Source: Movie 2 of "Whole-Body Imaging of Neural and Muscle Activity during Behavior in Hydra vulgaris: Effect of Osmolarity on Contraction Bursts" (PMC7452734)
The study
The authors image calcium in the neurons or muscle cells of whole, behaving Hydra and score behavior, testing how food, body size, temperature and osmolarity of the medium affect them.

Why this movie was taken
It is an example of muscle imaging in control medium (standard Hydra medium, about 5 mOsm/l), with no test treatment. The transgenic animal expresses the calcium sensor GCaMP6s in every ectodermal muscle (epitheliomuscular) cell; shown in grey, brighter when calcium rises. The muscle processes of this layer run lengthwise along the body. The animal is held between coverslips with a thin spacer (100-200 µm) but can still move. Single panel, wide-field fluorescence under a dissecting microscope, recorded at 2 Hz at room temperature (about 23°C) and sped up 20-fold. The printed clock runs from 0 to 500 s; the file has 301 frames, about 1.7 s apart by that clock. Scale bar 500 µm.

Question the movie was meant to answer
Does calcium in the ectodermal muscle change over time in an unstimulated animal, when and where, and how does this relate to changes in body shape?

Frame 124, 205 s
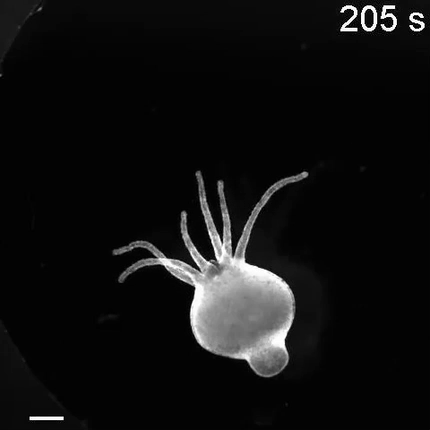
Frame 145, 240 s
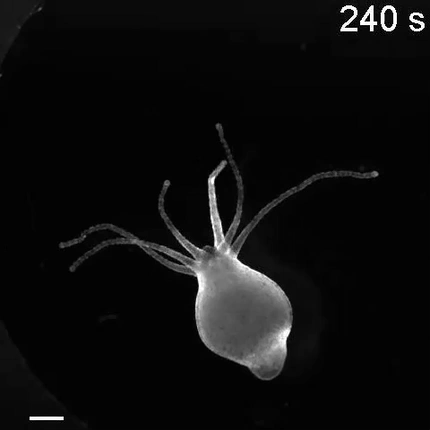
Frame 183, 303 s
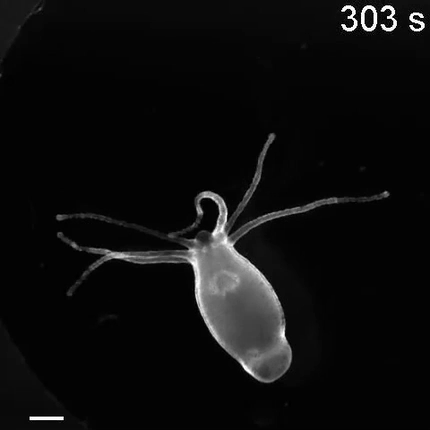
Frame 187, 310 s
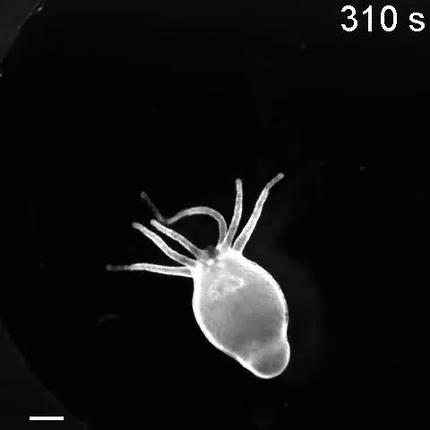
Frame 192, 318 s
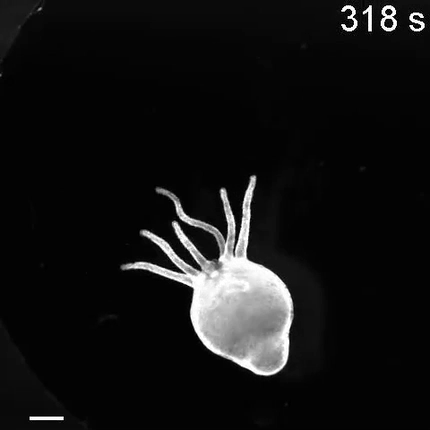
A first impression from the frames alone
A local bright spot expands slowly into a hollow ring before the second burst. Frames show: a small spot at about 250 s grows into a patch by 270 s. By about 283-285 s it is a ring with a dimmer centre, and it is nearly 0.4 mm across by 298 s while the surrounding wall stays dim. Inference: a radius of about 0.2 mm in about 48 s gives roughly 4 µm/s. That is far slower than the sheet-wide pulses, which light the trunk within one 1.7 s interval. A hollow centre and irregular rim fit cell-to-cell calcium spread with recovery behind the front (gap junctions or store release). The same muscle sheet would then carry a second, slow mode of excitation that the background does not mention. Gut contents, an attached organism, or a response to local damage or light remain possible.

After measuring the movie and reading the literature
Slow ring-shaped calcium wave in Hydra's skin muscle
In one resting Hydra, between two whole-body contractions, a bright calcium spot on the body spread over about 45 seconds into a ring with a recovered centre, at roughly 3-7 micrometres per second and slowing as it went, far slower than the flashes that drive contraction.

What could not be tested comes first. This is one animal in one muscle movie; there is no calcium-insensitive channel, no blocker, no unmounted control, and neither other movie images muscle. Cause and mechanism are therefore open.

What is seen is clear. Hydra's outer muscle sheet usually flashes as a whole when the animal contracts. About a minute before the second contraction burst, a spot lights up on the upper body column, grows into a patch and becomes a hollow ring about 0.4 mm across. Each distance from the origin rises and then falls, later further out, and the centre is back at background while the rim is still bright. Half-maximum arrival gives 4.9 µm/s overall (r2 0.98). Four other body sites showed no ring, the highest reaching 0.15 against 0.5-0.8 in the ring. Body shape hardly changed, so stretching does not explain it.

The pattern belongs to the body wall: the ring was squashed and widened as the animal contracted, and the first burst pulse brightened its centre and surroundings by a similar 70%. Gut content, an attached organism or a glass-contact ring fit poorly.

Counts limit the claim. Of three local events, one made a clean ring. A second, near the foot, spread to about 250 µm in 25 s while its origin dimmed, but that measurement is affected by motion, the bright edge and a baseline that already held the spot. The third, near the first ring's position after the second burst, grew to about 110 µm and faded without a ring.

Some measurements go against a simple travelling wave. The front slows, from 6.6 to 4.2 µm/s by half-maximum and from 10.6 to 3.3 by fixed threshold, and its amplitude falls to a third by 174 µm. Spread from a brief source is therefore a serious rival to a self-renewing wave. Irritation by mounting or light is about as likely a trigger as spontaneous activity.

Figure 2 and the passages read describe synchronous, body-wide muscle activity measured as whole-body brightness; the ring is neither mentioned nor plotted there. Figures 1, 3 and 5 were not opened. The nearest opened work is radial calcium waves in fly wing discs, 15-18 µm/s, and slower injury waves. A Hydra study that pressed the body found no spread from the site. What is left as new is this geometry and slow speed in Hydra. Szymanski and Yuste 2019 and the Wang model, not available here, may already describe slow muscle waves, so I score it a new case of a known kind.

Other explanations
1. Same wave, but provoked by mounting pressure, minor damage or the mercury lamp: about 0.5. For: coverslip mounting and lamp, a later patch near the same position, fly discs show slow waves after mechanical stress. Against: no visible lesion; a second site is active. Not tested.
2. Spread and decay from one brief source without regeneration (diffusing calcium, IP3 or ATP): about 0.4. For: slowing front, falling amplitude. Against: hollow ring with centre below rim, half-maximum arrival near linear overall (r2 0.98). Linear beat square-root time for equivalent radius (residual 3387 vs 5321) but those early radii are unreliable, so this carries little weight.
3. Gut contents or attached organism: about 0.04. Against: absent before 248 s, patch turns to ring with timed recovery, deforms with the wall.
4. Glass-contact patch, focus or optical ring: about 0.05. Against: width falls slightly while the ring grows, granular irregular rim, up to +80% brightness. Not directly tested.
5. Display scaling, compression or stretching: about 0.02. Control sites show no ring and shape is nearly constant.
6. Endodermal signal seen through the wall: low because the sensor is described as ectodermal; the pixels cannot exclude it.

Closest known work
Nearest in geometry, opened: PMC5317010, Drosophila wing disc; waves start in small regions and travel radially with calcium falling behind the front, 15-18 µm/s in the pouch, needing gap junctions and IP3R. Left as new here: the same geometry in a Hydra carrying an ectodermal muscle sensor, 3-7 µm/s, unstimulated but mounted.
Opened, PMC4980486: Drosophila disc slow InsP3R waves after mechanical stress, 0.76 µm/s in vivo, sometimes recurring.
Nearest in animal, opened, PMC8324302: Hydra epitheliomuscular imaging; a local press gave fast activity throughout the endoderm and no propagation from the site; passive calcium diffusion estimated at about 100 s for 0.5-1 mm. No slow ring in the passages read.
Opened, PMC11925399: regenerating Hydra, local stretching; no slow calcium ring in passages read. Opened, PMC10620158: Clytia wounds and ATP; only cites vertebrate calcium waves in passages read.
Not opened, not returned by search: Szymanski & Yuste 2019 and Wang et al. 2020 preprint/2023. From memory they treat slow muscle calcium activity; they could make this ordinary.

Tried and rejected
First automatic ring segmentation locked on to the bright body edge and gave a meaningless shrinking radius; discarded. Equivalent radius before about 255 s in a check is inflated by background. An automatic search for local transients returned nothing, missing even the visible ring, so it gives no event count or absence; the three events were found by eye. Radial measurement over the first 80 s showed faint flicker and no ring. Fast-pulse speed is only a lower limit at 1.7 s sampling.

